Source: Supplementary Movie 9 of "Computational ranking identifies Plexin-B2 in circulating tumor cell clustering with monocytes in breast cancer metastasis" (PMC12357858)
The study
The authors ask whether the transmembrane protein Plexin-B2 (PLXNB2) affects how breast tumor cells associate with each other and with white blood cells, using knockdown, knockout and re-expression of full-length or mutant PLXNB2 in cultured cells, plus mouse models and patient blood.

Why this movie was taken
It is the control for a clustering assay that also tests PLXNB2-knockout cells and knockout cells given full-length or mutant PLXNB2. It shows human MDA-MB-231 triple-negative breast cancer cells with PLXNB2 intact. In the assay, 20,000 trypsinized, resuspended tumor cells are plated per well of a 96-well plate coated with PolyHema and imaged in an IncuCyte live-cell imager. Single panel, green fluorescence; green marks the tumor cells, probably through an eGFP label (not stated for this movie), and is not described as an activity reporter. Ten frames; no clock is printed and the interval is not given (these assays are monitored for up to 24 h). Scale bar 300 µm; field 1.70 x 1.27 mm.

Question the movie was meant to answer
How are control tumor cells arranged in suspension, and does this change over time?

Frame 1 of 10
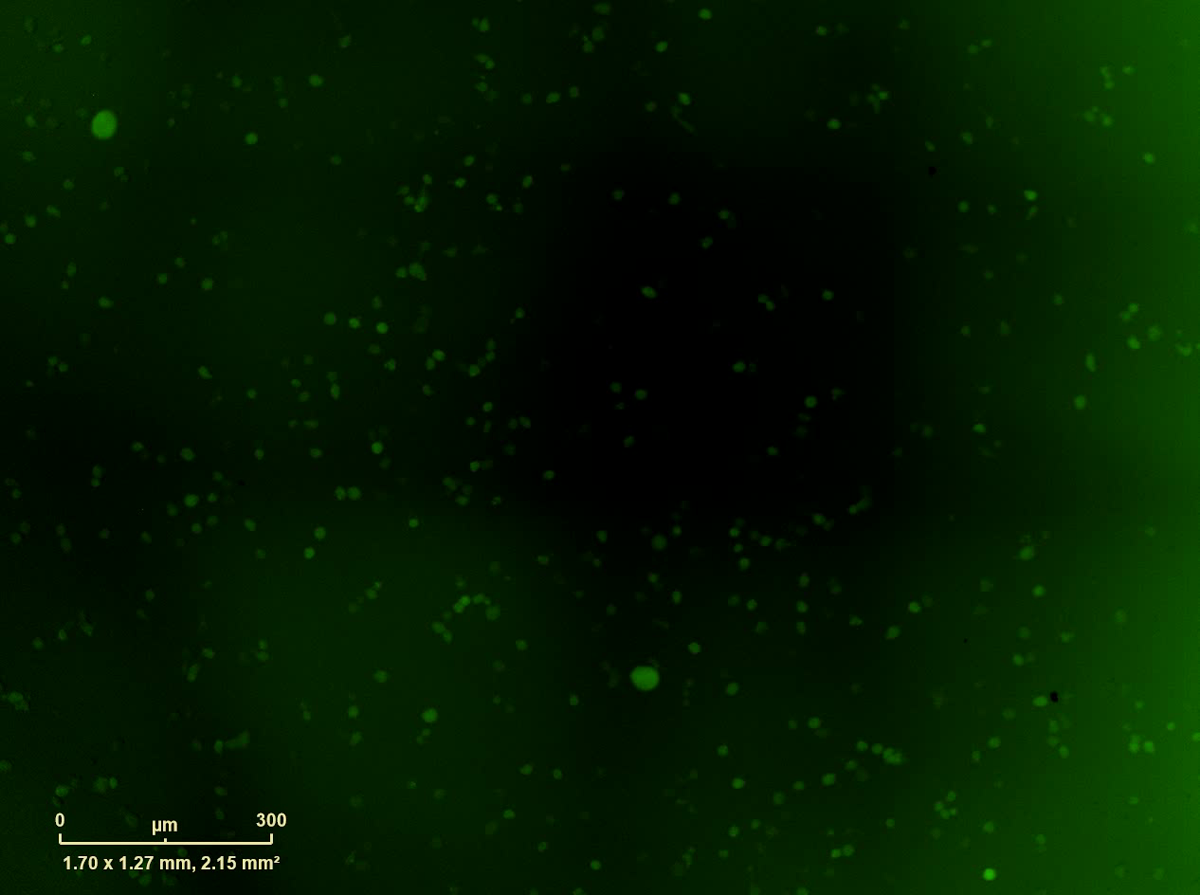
These MDA-MB-231 cells have been stripped from their dish and denied a new surface: PolyHema blocks the integrin-based attachment and spreading they would normally use, so lasting contacts must form mainly between cells. In other work, this line has little or no E-cadherin, so its clustering depends on other surface proteins. Plexin-B2, a transmembrane receptor best known for binding class 4 semaphorins, is the candidate tested here. This control, with PLXNB2 intact, sets the baseline for the knockout and rescue cells; clustering matters because clustered circulating tumor cells seed metastases more efficiently than single ones.

At the start the population is largely dispersed. Most cells are rounded singles roughly 15 µm across, as expected without a surface to spread on, alongside pairs and a few short chains or loose groups. These groups could be early adhesion, incomplete dissociation or chance contact after settling; one frame cannot tell. Trypsin may also have clipped adhesion proteins that the cells must now replace. Two much larger bodies, nearly 40 µm wide, could be giant cells, compact aggregates or debris. Dim cells may lie out of focus or express less label, and the uneven background makes brightness a poor guide to cell state.

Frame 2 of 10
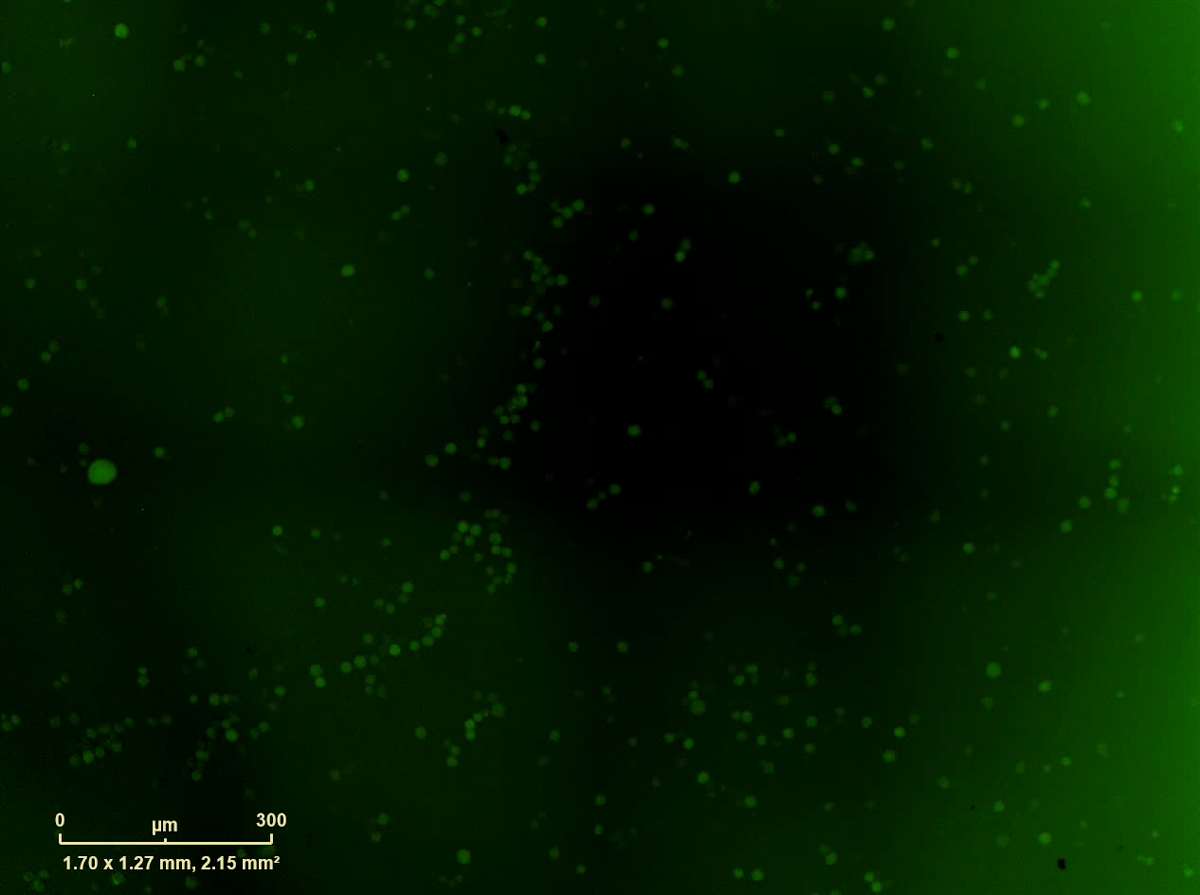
The cells are still unanchored and have been gathered into loose strings and bands, but they have not yet built compact clusters. Almost no cell or group can be matched to its earlier position. Dark specks across the field shifted together by about 235 µm, so part of that mismatch is field repositioning; beyond it, one giant body, if it is the same one, travelled a further 260 µm or so, as expected where PolyHema denies cells a grip. Cells now line up in curved files several hundred micrometres long, with sparser territory between them. Within these files most remain separate, evenly round beads, many with visible gaps, and they show none of the flattened borders or merged outlines of tight adhesion.

Fluid currents, settling or unevenness in the coating probably did the gathering; active crawling seems unlikely for rounded cells on this surface. The crowding still matters, because it brings membranes close enough for surface proteins, perhaps including Plexin-B2, to engage. Whether touching neighbours are bonded is unclear: cells that stay together through further drift would support adhesion.

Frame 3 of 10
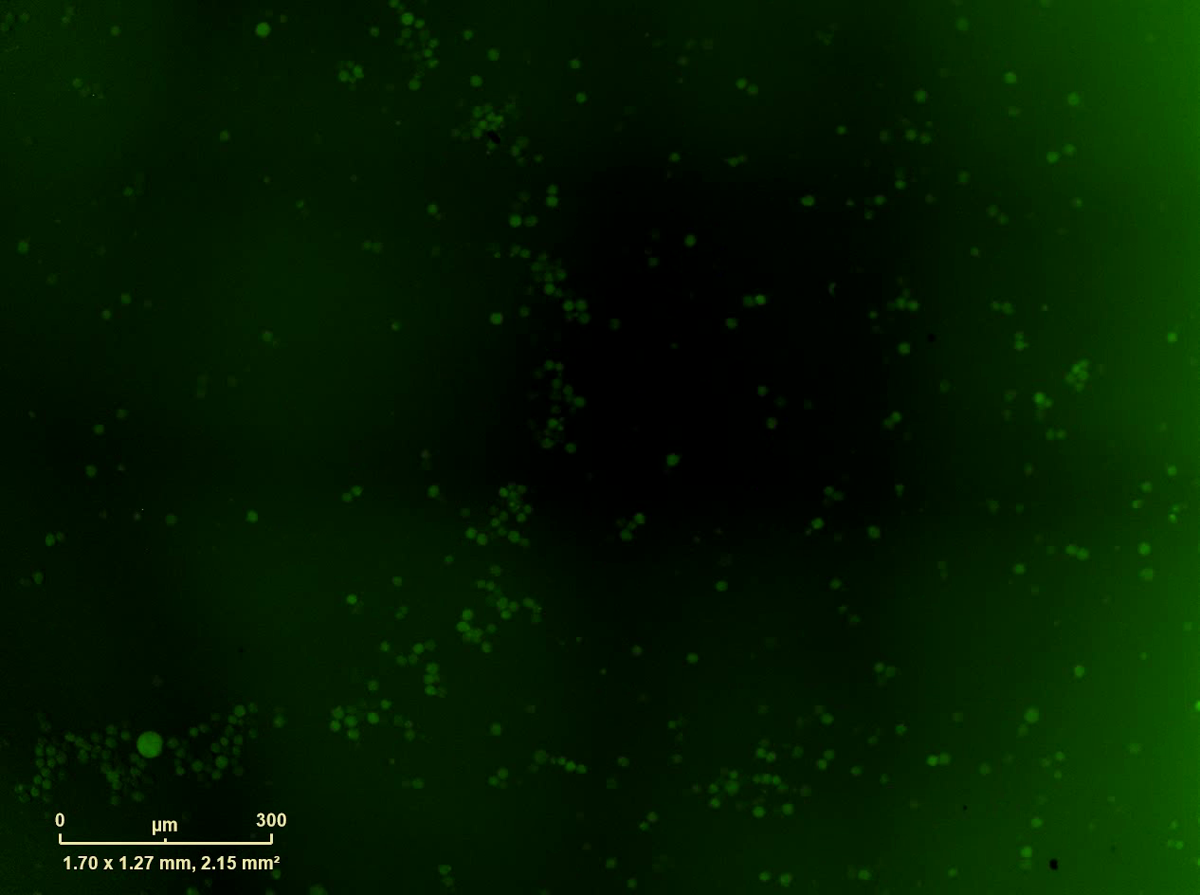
The cells are moving from strung-out files to separate loose groups, the first local consolidation in this control. The curved band seen earlier keeps roughly its course, but it is now divided into clumps of about five to twenty cells with gaps between them. Near the lower-left edge, where loose files already lay, the cells have roughly doubled from about thirty to sixty, and the giant body now sits among them. If it is the same giant body, it moved nearly 400 µm while the dark specks held still, so this is real transport: even the largest object remains unanchored, and it joined a crowd that had begun forming without it.

A band that persists while its contents shift suggests that a dip in the coating or a steady flow is concentrating the cells. Its division into clumps is what weak adhesion would produce once neighbours touch and hold, possibly helped by Plexin-B2, but passive crowding could do the same. Cells in the groups remain round and individually distinct, so there is still no sign of compaction, and many singles and pairs remain elsewhere.

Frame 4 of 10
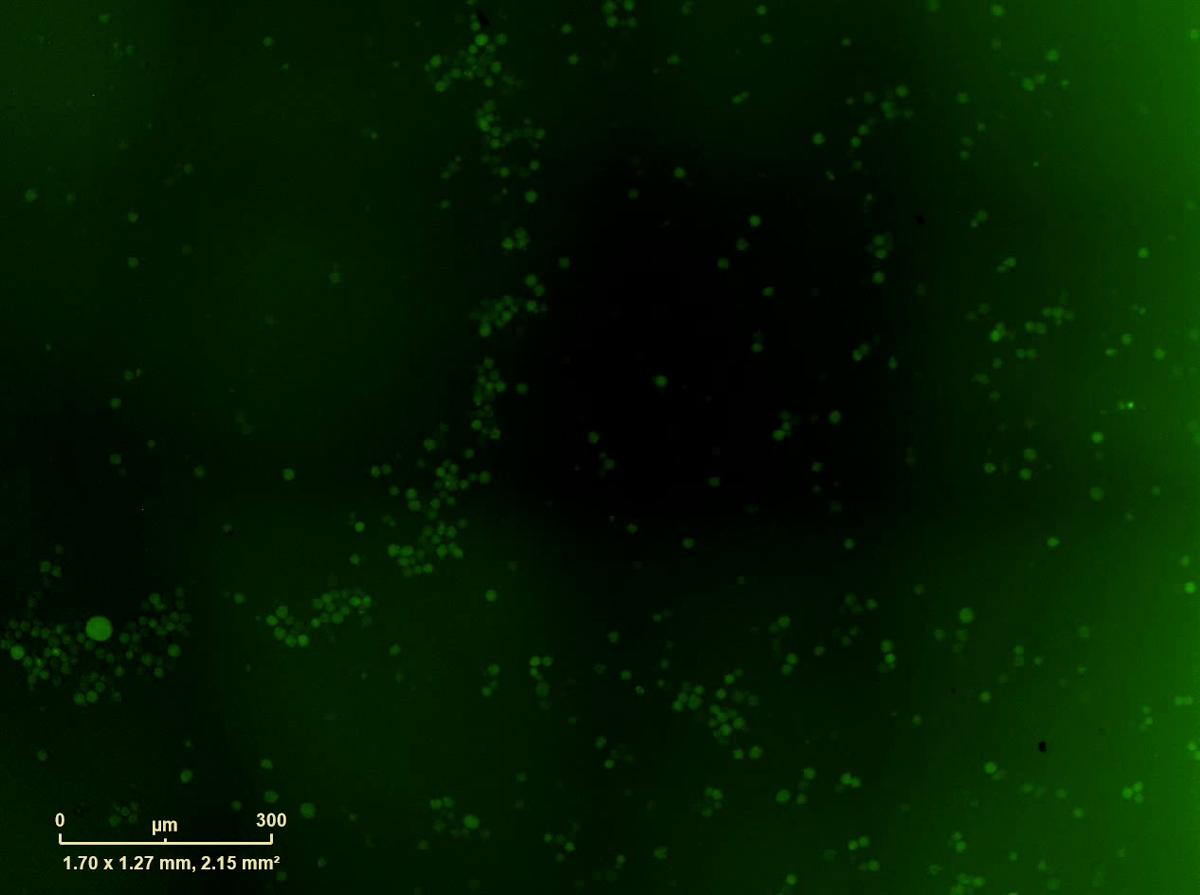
The loose groups are tightening as neighbouring cells close the gaps between them. Along the lower part of the curved band, cells that were scattered now form denser, touching groups; just beside the giant body's crowd, about twenty sit in a short, nearly continuous strip. Individual cells remain round and distinct, so these are packed assemblies, still short of the smooth, compacted borders of a spheroid.

The giant body and its crowd kept broadly the same layout while shifting together, which fits weak adhesion but also cells sharing one current or dip. Dark specks across the field shifted together by about 165 µm, so field repositioning explains most of this motion; relative to the specks the giant body moved only about 55 µm, far less than its nearly 400 µm in the previous interval.

The cells still moved unevenly relative to those specks, probably through settling or flow that brings membranes together. Adhesion, possibly aided by Plexin-B2, could then retain contacts, though many singles remain.

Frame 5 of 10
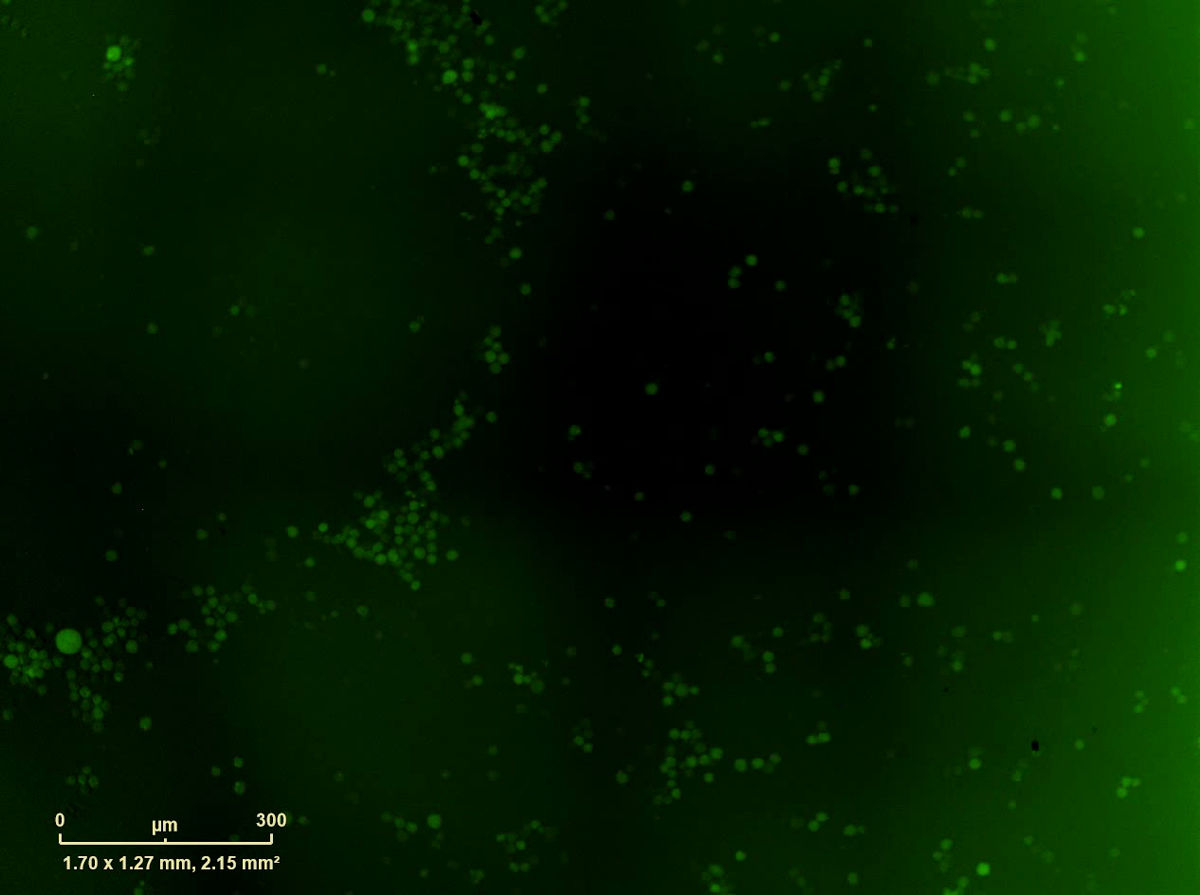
The cells are now collecting into fewer, larger assemblies, but still as crowds of separate round cells. Along the curved band, several neighbouring groups have run together into one roughly triangular patch of about fifty or more cells, and the upper band has thickened, apparently with cells arriving from outside the field. The dark specks barely moved this time, while the giant body and many cells shifted about 40-60 µm, so this is mostly real drift across the non-adhesive coating.

Contacts do not all tighten. The short strip called nearly continuous earlier most likely slid toward the giant body and is now a looser group with visible gaps, which weakens my reading that it was consolidating. Such loosening suggests weak, reversible contacts or mere crowding. Transport is probably bringing cells together, and adhesion, possibly involving Plexin-B2, would have to stabilise those contacts. Scattered singles and small groups still occupy the rest of the field.

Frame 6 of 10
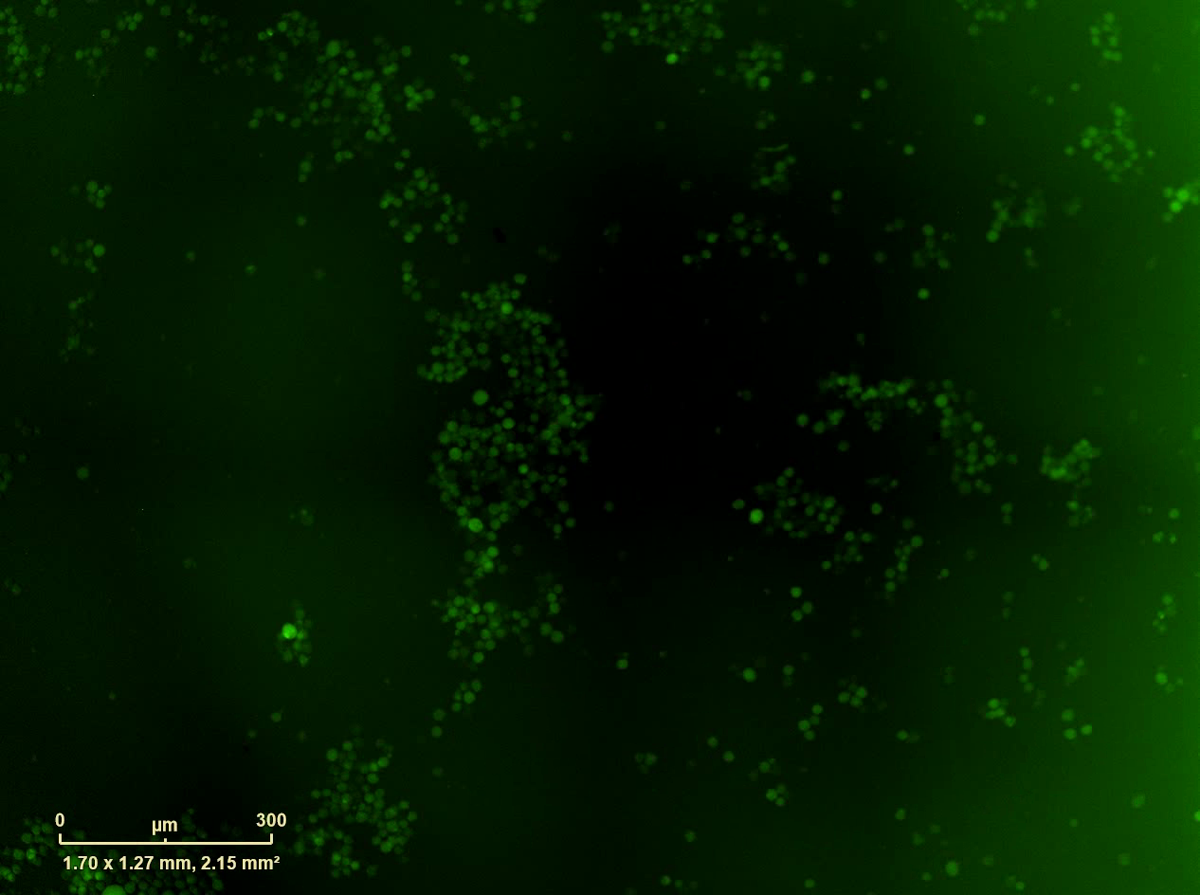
The cells are now gathered into much larger assemblies, the biggest a loose raft of roughly 200, yet they still associate as individual spheres. The dark specks shifted together by about 300 µm, so field repositioning brought new territory into view. Allowing for that, the raft lies where the upper band should be, and probably includes that band plus cells previously out of view. Its size therefore overstates growth.

Gathering also looks real: on the opposite side of the field, small groups and singles have given way to an arc and patches of tens of cells, with fewer isolated cells between them. Transport across the ungripped surface probably delivers cells, while adhesion, possibly involving Plexin-B2, may help retain them.

The raft remains mostly sheet-like and full of holes, with only local crowding or overlap along its margins. Tightly adherent cells would be expected to pull inward and round up their shared boundary, so contacts here are probably still weak or recent.

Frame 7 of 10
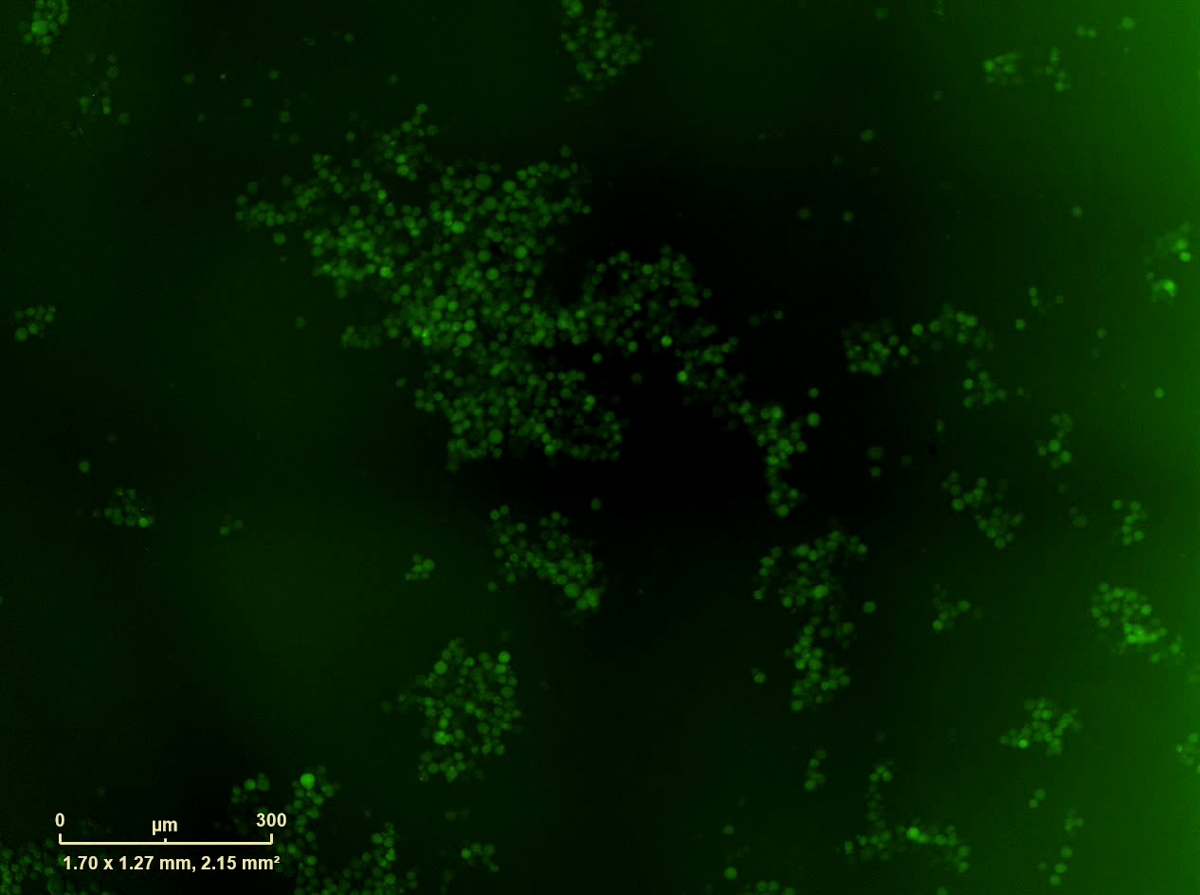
The cells now associate mostly in groups: a raft of several hundred, roughly twice the largest seen before, dominates the field, and patches of ten to several dozen cells surround it, with fewer singles between them. The dark specks barely moved this time, so the field held still and the cells themselves were transported. I cannot trace the earlier raft confidently into this one, because its internal pattern is not preserved, and some cells may have drifted in from outside. Even so, the raft gained more resolvable cells (about 160) than the whole field did (about 90), while cells present as singles or pairs fell from about a quarter of the population to a seventh. Both fit existing groups and free cells joining neighbours, although exchange across the field edge prevents a strict tally.

The raft has also become more crowded. Cells in its core overlap, some sharp and others blurred, so they probably sit at different heights and are beginning to pile up. A looser arm of cells trails from one side, as if separate bands had met and joined. Merging by drift, with contacts retained by adhesion that may involve Plexin-B2, would explain this, though passive crowding is not excluded. The cells stay round and the edges ragged, so compaction has not followed.

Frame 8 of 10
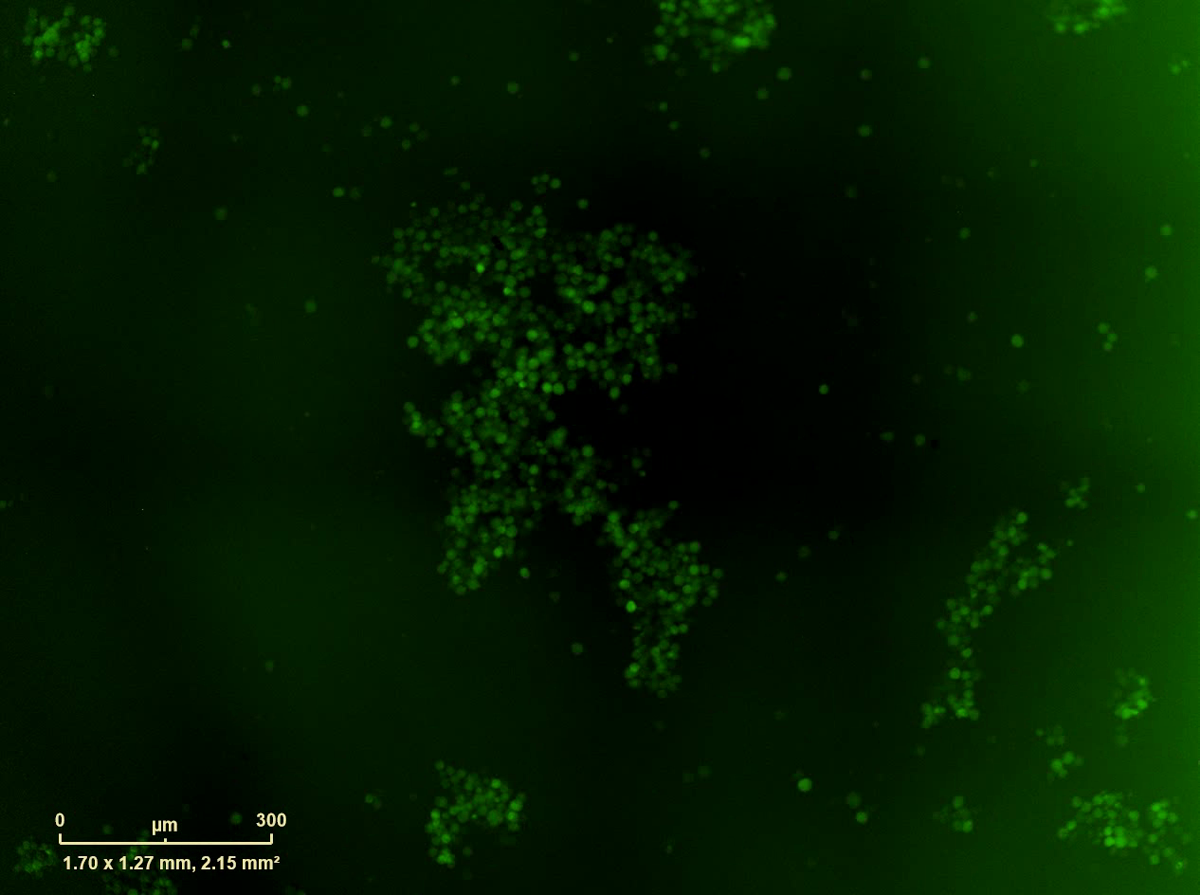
The main assembly is rearranging without clearly growing. If this is the same raft, its broad sheet has narrowed into a branched body about 750 µm long with about as many resolvable cells as before, a little over 300. The thin trailing arm is gone, and a lobe of sixty or more resolvable cells now hangs from a narrow neck. The arm may have folded in to make the lobe, or a neighbouring patch may have docked there while other cells left; the change is too large to follow cell by cell. Beyond the raft, many of the scattered small groups have been replaced by one elongated chain and wider empty territory. About a quarter fewer cells are in view, and a far-side dark speck stayed in place, so many groups probably drifted out and were not absorbed by the raft.

A raft that bends without dispersing fits contacts strong enough to hold, perhaps partly through Plexin-B2, yet loose enough to rearrange; shared flow could also do this. The cells remain round, with gaps and ragged margins, so compaction is still absent. Many singles persist, especially above the raft, which weakens my earlier suggestion that free cells were being steadily used up.

